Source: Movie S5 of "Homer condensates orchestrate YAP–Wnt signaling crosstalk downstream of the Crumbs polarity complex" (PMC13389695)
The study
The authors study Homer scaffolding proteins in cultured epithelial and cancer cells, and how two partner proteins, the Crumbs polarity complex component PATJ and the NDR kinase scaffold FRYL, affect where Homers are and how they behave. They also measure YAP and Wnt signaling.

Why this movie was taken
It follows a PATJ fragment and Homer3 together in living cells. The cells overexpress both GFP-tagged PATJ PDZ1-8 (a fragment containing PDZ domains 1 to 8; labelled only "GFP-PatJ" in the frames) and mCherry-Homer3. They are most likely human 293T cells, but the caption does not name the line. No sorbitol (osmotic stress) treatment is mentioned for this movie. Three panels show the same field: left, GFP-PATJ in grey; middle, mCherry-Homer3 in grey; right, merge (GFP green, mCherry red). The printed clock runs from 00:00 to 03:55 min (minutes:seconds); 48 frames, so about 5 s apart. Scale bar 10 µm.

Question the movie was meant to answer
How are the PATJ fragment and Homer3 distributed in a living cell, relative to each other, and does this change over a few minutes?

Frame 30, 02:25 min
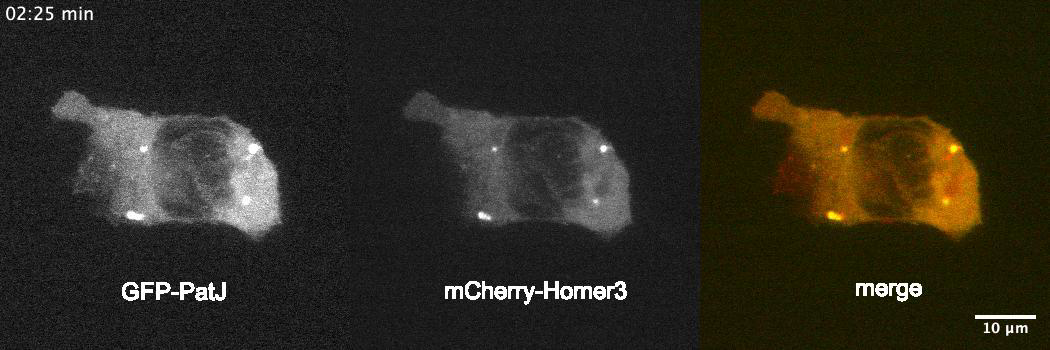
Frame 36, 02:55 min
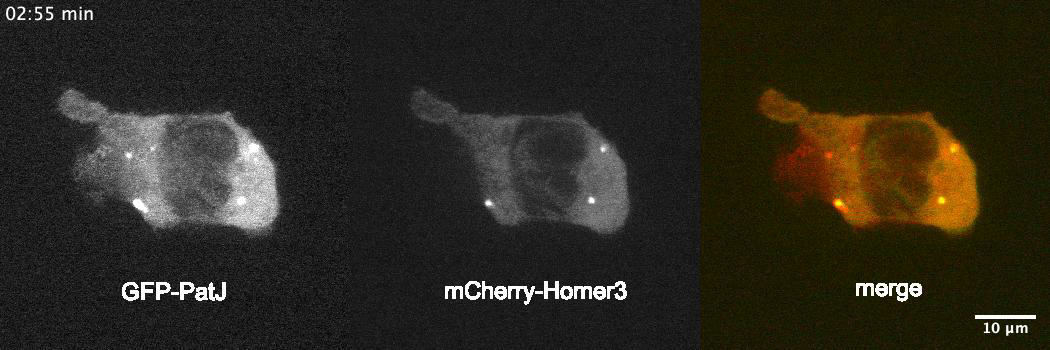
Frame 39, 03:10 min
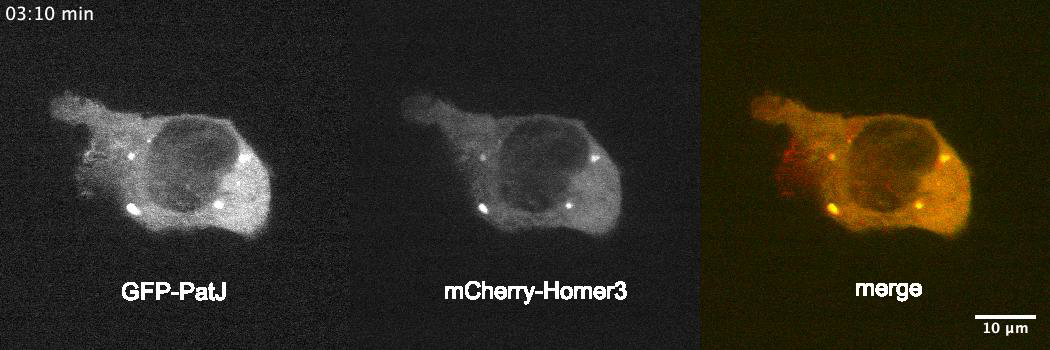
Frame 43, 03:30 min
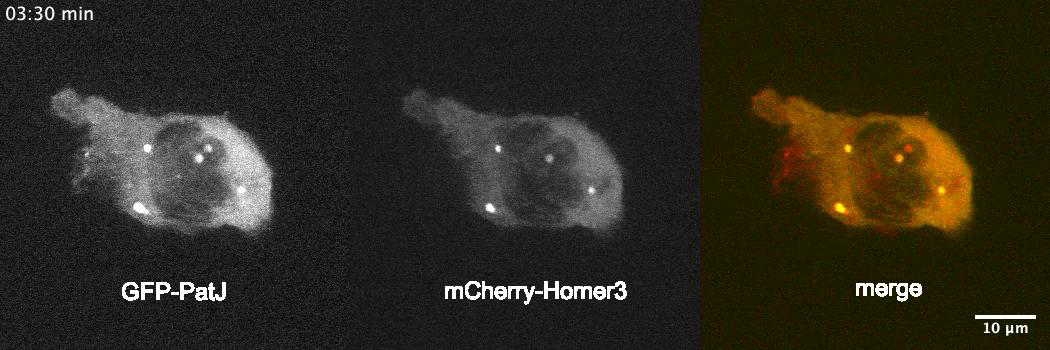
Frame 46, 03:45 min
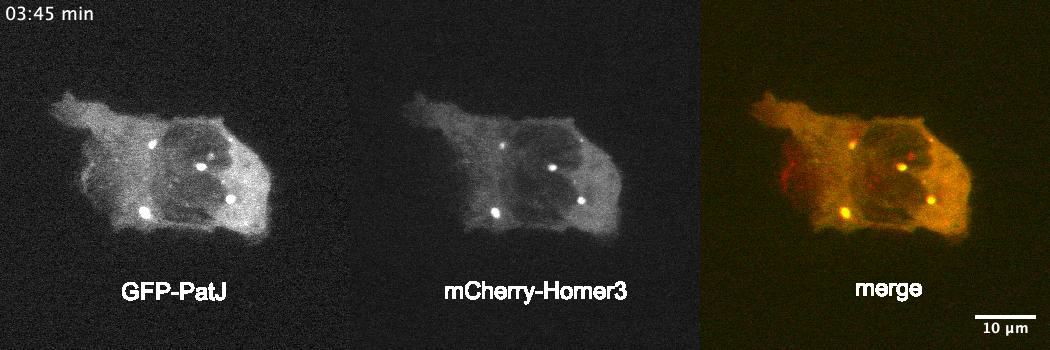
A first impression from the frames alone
Two shared scaffold bodies join but relax only slowly, incompletely and with reversals. Seen: two separate bodies (02:05-02:10) become one rod by 02:20. The rod is still elongated at 03:55, though shorter and thicker; earlier notes give a PATJ length-to-width ratio falling from about 2.4 to 1.7. Known: simple fluid condensates of this size usually round up within seconds. Inference: the bodies may be viscous or gel-like, or membrane-bound clusters that adhere. If material-like, Homer3/PATJ crosslinking gives long-lived bonds and a near-arrested fusion. A rod tilting in depth could mimic part of the relaxation.

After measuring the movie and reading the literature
Two PATJ/Homer3 droplets join and round slowly
In the one joining event seen, in one living cell, two protein droplets become a rod that grows rounder over about 20 frames; this fits a poorly fluid material, and the paper's own figures suggest each frame is 5 minutes and not 5 seconds.

Homer3 and a PATJ fragment form shared bright bodies in cultured cells. The first reader saw two of them join and relax slowly, incompletely and with reversals. There is one such event, in one cell; I found no second clear merger of shared bodies in the movie. The tests that would settle material state (z-stacks, membrane dye, half-body FRAP, more events) cannot be run on this file.

Joining and slow rounding are seen. Two bodies are separate through frame 28 and form one rod from frame 29. From frames 29-33 to 44-48 the length-to-width ratio falls from 2.3 to 1.7 in GFP and from 2.2 to 1.5 in mCherry. Length falls, width rises and area is steady, which simple tilt would not give.

Several measurements weaken the rest. A single body before contact spans 1.05-1.51 in mCherry, and the merged body ends at 1.28-1.50, so incomplete rounding shows only in clipped GFP. The second body was already elongated in GFP before contact. The mCherry sum rises about 1.7-fold at joining, so focus or added Homer3 contributes. Reversals lie within scatter and are not significantly correlated between channels.

The time scale needs correction. The printed clock was read as 5 seconds per frame. Movie S3 has the same 5-unit clock, and its frames 8-10 are the Fig. 5B panels labelled 0, 5 and 10 minutes. Movie S5 is therefore probably also 5 minutes per frame. This is inference: no source states its interval, and the Movie S2 to Fig. 4H match is loose. The mCherry time constant of 10-14 frames would then be about an hour.

The best explanation, at about 65%, is coalescence of poorly fluid condensates. The paper's FRAP of the same pair supports it: Homer3 recovers only about 10-15%, PATJ about 40%, and fixed bodies can be rod-like. A Homer3-only pair in Fig. S8D stays bilobed after joining. PATJ crosslinking is untested and not favoured, since a PATJ mutant unable to bind Homer leaves Homer3 about equally immobile. Adhesion without mixing is not excluded.

One FRYL/Homer3 pair rounds in about 3-6 frames in GFP, but its Homer3 channel does not follow, so a partner effect is only a lead. Fusion arrested by long-lived bonds is known in simulations. The nearest paper is the source itself, which shows the ingredients but not this time course. This is one new case of a known kind, of modest interest.

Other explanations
1. Bodies that adhere and compact or rotate without mixing (about 17%). For: two lobes still fit at 0.74-0.92 um late. Against: width grows and the ratio nears that of a single body. A blurred ellipse can also fit as two lobes, so not excluded.
2. Tilt or focus change as the main cause (about 10%). For: mCherry sum rises at joining and dips in f35-37. Against: simple tilt lowers projected area and leaves width unchanged; area is steady and width rises.
3. Clipping, inherited shape of the second body, or uptake of cytosolic protein thickening the rod (about 6%). For: saturated GFP, elongated second body before contact, mCherry rise. Against: the less clipped mCherry also rounds.
4. Membrane-bound vesicles (about 2%). Homer-only puncta show no membrane, but these bodies were not tested.
5. Motion blur: unlikely; elongation lasts many frames and the control body, measured the same way, is rounder.

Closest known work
Nearest: PMC13389695 (source, opened). Same: proteins, cells, low Homer3 mobility, irregular bodies, lobed Homer3 fusions. Left as new: only the time course of one PATJ1-8/Homer3 joining event, and the likely clock-unit correction.
PMC11788481 (opened): simulations in which long-lived sticker bonds arrest droplet fusion; same idea, no Homer or PATJ found in the passages read.
PMC11324514 (opened): PATJ drives elongation of ZO-1 condensates at the apical membrane, with fusion and fission; wetting in polarised tissue, not slow rounding in cytoplasm.
PMC8811844 (search result only, not opened): FUS LC condensates with arrested coalescence.
PMC7211019 (search result only, not opened): Par complex phase separation.

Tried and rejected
Conservation of signal, claimed in my first draft from f25 alone: withdrawn; over f22-48 mCherry rises about 1.7-fold at joining. Reversals: within scatter. Tilt as sole cause: not favoured on area and width. Duplicate frames: none. First crop missed the bodies, redone. Window flux of a check was contaminated by the cell edge and is not used. GFP two-lobe fits were unstable from clipping. Cell-outline overlap did not settle the clock. Nuclear-texture test failed on array size, repeated, weak. Search for a second event in the same cell: none clear.

